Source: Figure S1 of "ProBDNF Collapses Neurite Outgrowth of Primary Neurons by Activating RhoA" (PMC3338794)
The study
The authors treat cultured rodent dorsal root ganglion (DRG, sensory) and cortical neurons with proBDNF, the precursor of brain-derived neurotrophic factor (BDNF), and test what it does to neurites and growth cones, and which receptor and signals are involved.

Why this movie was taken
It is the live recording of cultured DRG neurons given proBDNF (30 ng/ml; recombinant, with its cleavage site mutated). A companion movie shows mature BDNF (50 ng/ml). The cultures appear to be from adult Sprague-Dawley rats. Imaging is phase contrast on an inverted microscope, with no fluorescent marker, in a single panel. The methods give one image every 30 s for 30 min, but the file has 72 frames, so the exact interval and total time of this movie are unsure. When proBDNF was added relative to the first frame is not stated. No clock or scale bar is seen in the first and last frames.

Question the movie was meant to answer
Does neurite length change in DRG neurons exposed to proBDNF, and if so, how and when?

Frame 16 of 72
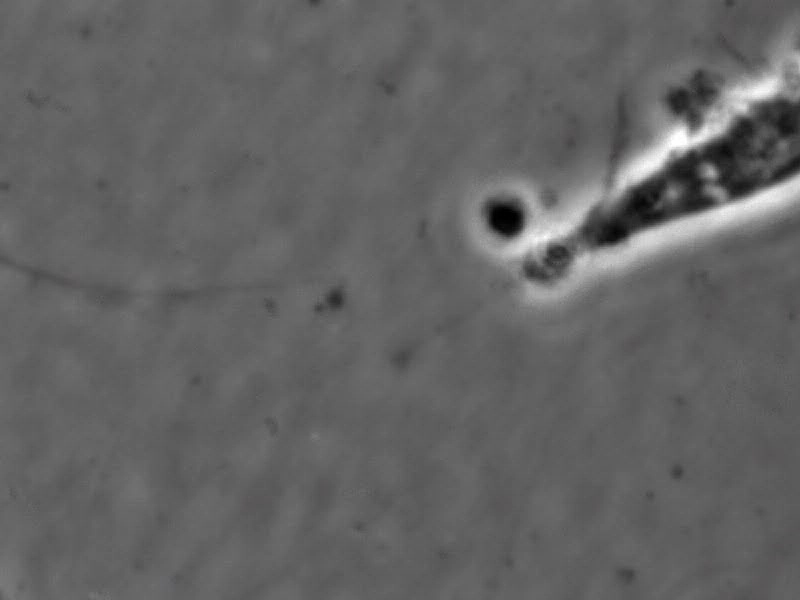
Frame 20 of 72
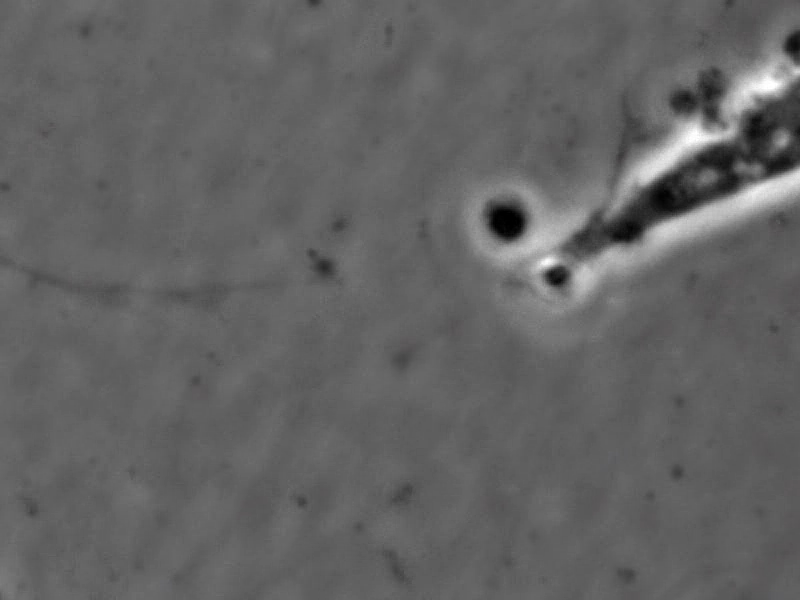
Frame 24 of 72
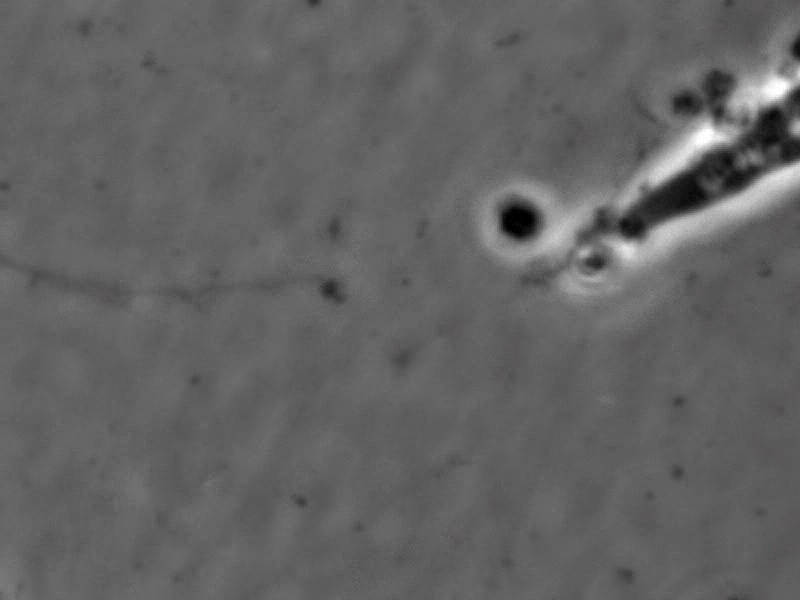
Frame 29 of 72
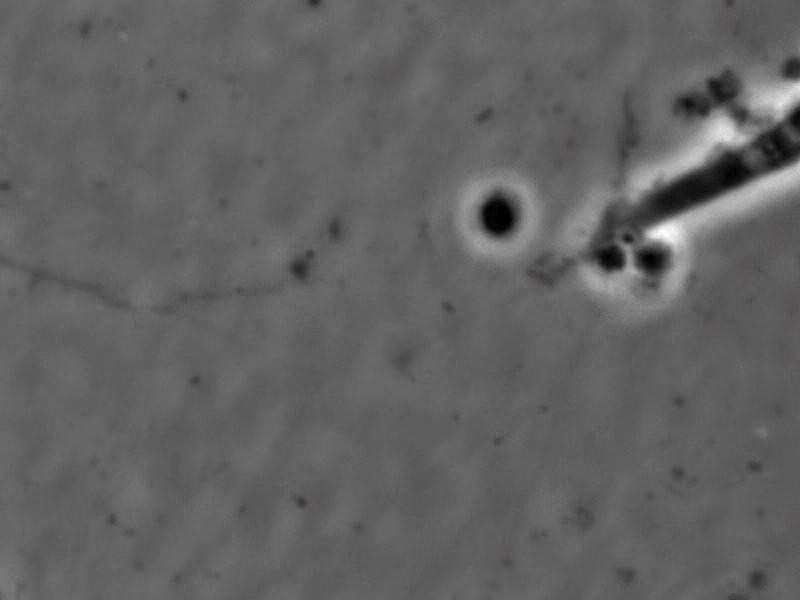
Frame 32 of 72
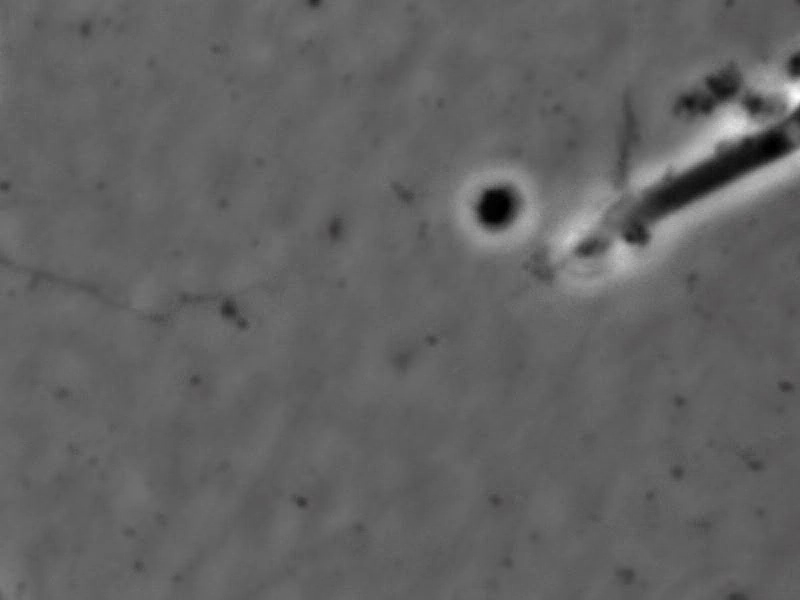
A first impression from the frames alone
The detached fibre shortens outward, away from its supposed parent, and may belong to or be attached to another cell. Seen: after losing its link with the tip, the fibre stays straight and visible up to a small particle at its near end at 23-25. From about 27 to 35 its near end kinks and draws outward, losing roughly half of its visible length, while the shaft is nearly stalled. Known: a passive retraction fibre cut from its cell should lie slack or recoil quickly. Inference: slow, delayed outward shortening suggests residual tension toward an unseen anchor, contraction of a severed distal neurite, or a process from another cell that met this tip end to end. In that last case loss of contact, and not only proBDNF, could have helped trigger retraction.

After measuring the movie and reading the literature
Stretched fibre left by retracting neurite springs back
In one recorded cell, a nerve-cell process pulling back stretches a thin fibre ahead of it; the link fades from view, and about a dozen frames later the fibre's free end draws away from that process while the fibre swings back close to the line it held before it was pulled.

One cell, one event. Who owns the fibre and why it let go cannot be tested in this movie, and the only other movie is a different treatment.

The first reader's observation holds. A thin fibre runs from the tip of the thick shaft out of the left side of the field, and is present from frame 1. As the tip withdraws by more than 200 px over frames 6-13, a straight link is visible between them; it is above noise at frames 10-13 and not from 14 on. At 24-26 the fibre's near end lies near x=350. It then kinks and draws outward, and by 33-40 ends near x=165-175, so about half of the visible length is gone.

The stills did not show that the fibre was also pulled sideways. At x=116-134 its median height went from 299 to 284 as the shaft withdrew, sat at 291 in frames 12-25, then moved to 305.5 by 27-32; the best change point is frame 26. The particle at its end starts outward at the same time. About two thirds of the lost length lies beyond the tip's position at frame 1. The best reading is therefore a delayed release of a stretched fibre held on its far side, at about 65%. The hold at the near end is inferred. Against a simple snap back: the outer fibre had already relaxed by frame 12, shortening is stepwise over 7-9 frames, and the fibre finishes about 7 px past its first line. Active contraction or step-by-step loss of adhesion probably adds to it.

The particle is loose debris that became coupled to the fibre. Fixed specks do not move and other debris shares no direction, which argues against flow.

Of the reader's inferences, residual tension toward an unseen anchor is supported. A process of another cell stays open: the fibre has side spikes and, in 9 of 9 sampled late frames, a fine protrusion above all 45 empty windows, but a living remnant of the same cell could do this. Loss of contact as the starter of the retraction does not fit, since the link was visible during most of it.

The paper does not mention the event in the passages read. Fig. 1A shows the fibre in two panels; Figs 2 and 5 show no such remnant. Retraction fibres that lengthen and release are known (PMC3705140). What is left is an outward-drawing remnant, seen once. Its main use is a caution that this example neurite was mechanically tethered while it withdrew.

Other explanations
1 and 2 concern whose fibre it is and can both go with recoil.
1. Remnant or distal neurite of the same cell (about 50%). For: lies end to end with the shaft at frame 1; the shaft leaves a second thin fibre with a foot near (400,360) at 9-19. Against: stays unbeaded for 72 frames with late protrusion, though a living fragment could do this.
2. Neurite of another cell touching tip to tip (about 35%). For: thicker away from the shaft, side spikes, and a fine protrusion toward the shaft in 9 of 9 sampled frames 56-72 (line score -2.15 to -5.0; 45 empty windows, strongest -1.86). Against: its far end is never seen.
3. Active contraction without stored stretch (about 20%). For: slow, stepwise. Against: sideways release at frame 26 shows that tension was present.
4. Medium flow (about 5%). Against: fixed specks stay put, and loose debris appears and vanishes with no shared direction. Flow speed itself was not measured.
5. Focus or image artefact (about 3%). Against: sharpness changes at 15-16, not strongly at 25-30.
6. Loss of contact started the retraction: not supported for the onset. The tip had moved more than 200 px with the link still visible. Any effect of contact before that is untested.

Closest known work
Nearest: PMC3705140 (opened, passages), growth cone collapse in NG108-15 cells. Same: filopodia stuck to the dish are drawn out as retraction fibres that lengthen as the neurite retracts until their distal contacts release; regrowth along remnants is noted. Left as new: here the link on the shaft side is lost, the far side holds, and the remnant draws outward with a delay.
PMC5478281 (opened, passages): cultured axons carry tension, and pulling changes their position. Differs: olfactory axon shafts, no remnant.
PMC5641356 (opened, passages): S1P makes neurites retract through RhoA/ROCK. Differs: no trailing fibre in passages returned.
PMC5660205 (not opened, search opening only): axons actively maintain lengthwise tension.

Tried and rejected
Automatic end finding failed after frame 29, jumping to a fixed phase gap near x=130; not used there. First particle track locked onto a fixed speck from frame 24; redone with gating around positions seen by eye. The first faint-link search found a line near y=271 that is also there at frames 31-32, so it is fixed background; with background removed nothing after frame 13 exceeded noise. Tip position by halo threshold is contaminated from about frame 13-14. Extending the fitted fibre line to the tip gave y=301, 305, 303, 299 at frames 8-11 against threshold tip y of 286, 291, 288, 287: 12-15 px off, likely because the threshold takes the edge of the halo, so exact collinearity is not proven by numbers; by eye they join. Line test in the BDNF movie: unusable. First protrusion test had windows containing the particle before frame 54; only 56-72 with better nulls is used. Ten literature searches found no report of this exact event; several returned off-topic lists, so absence is weak evidence.

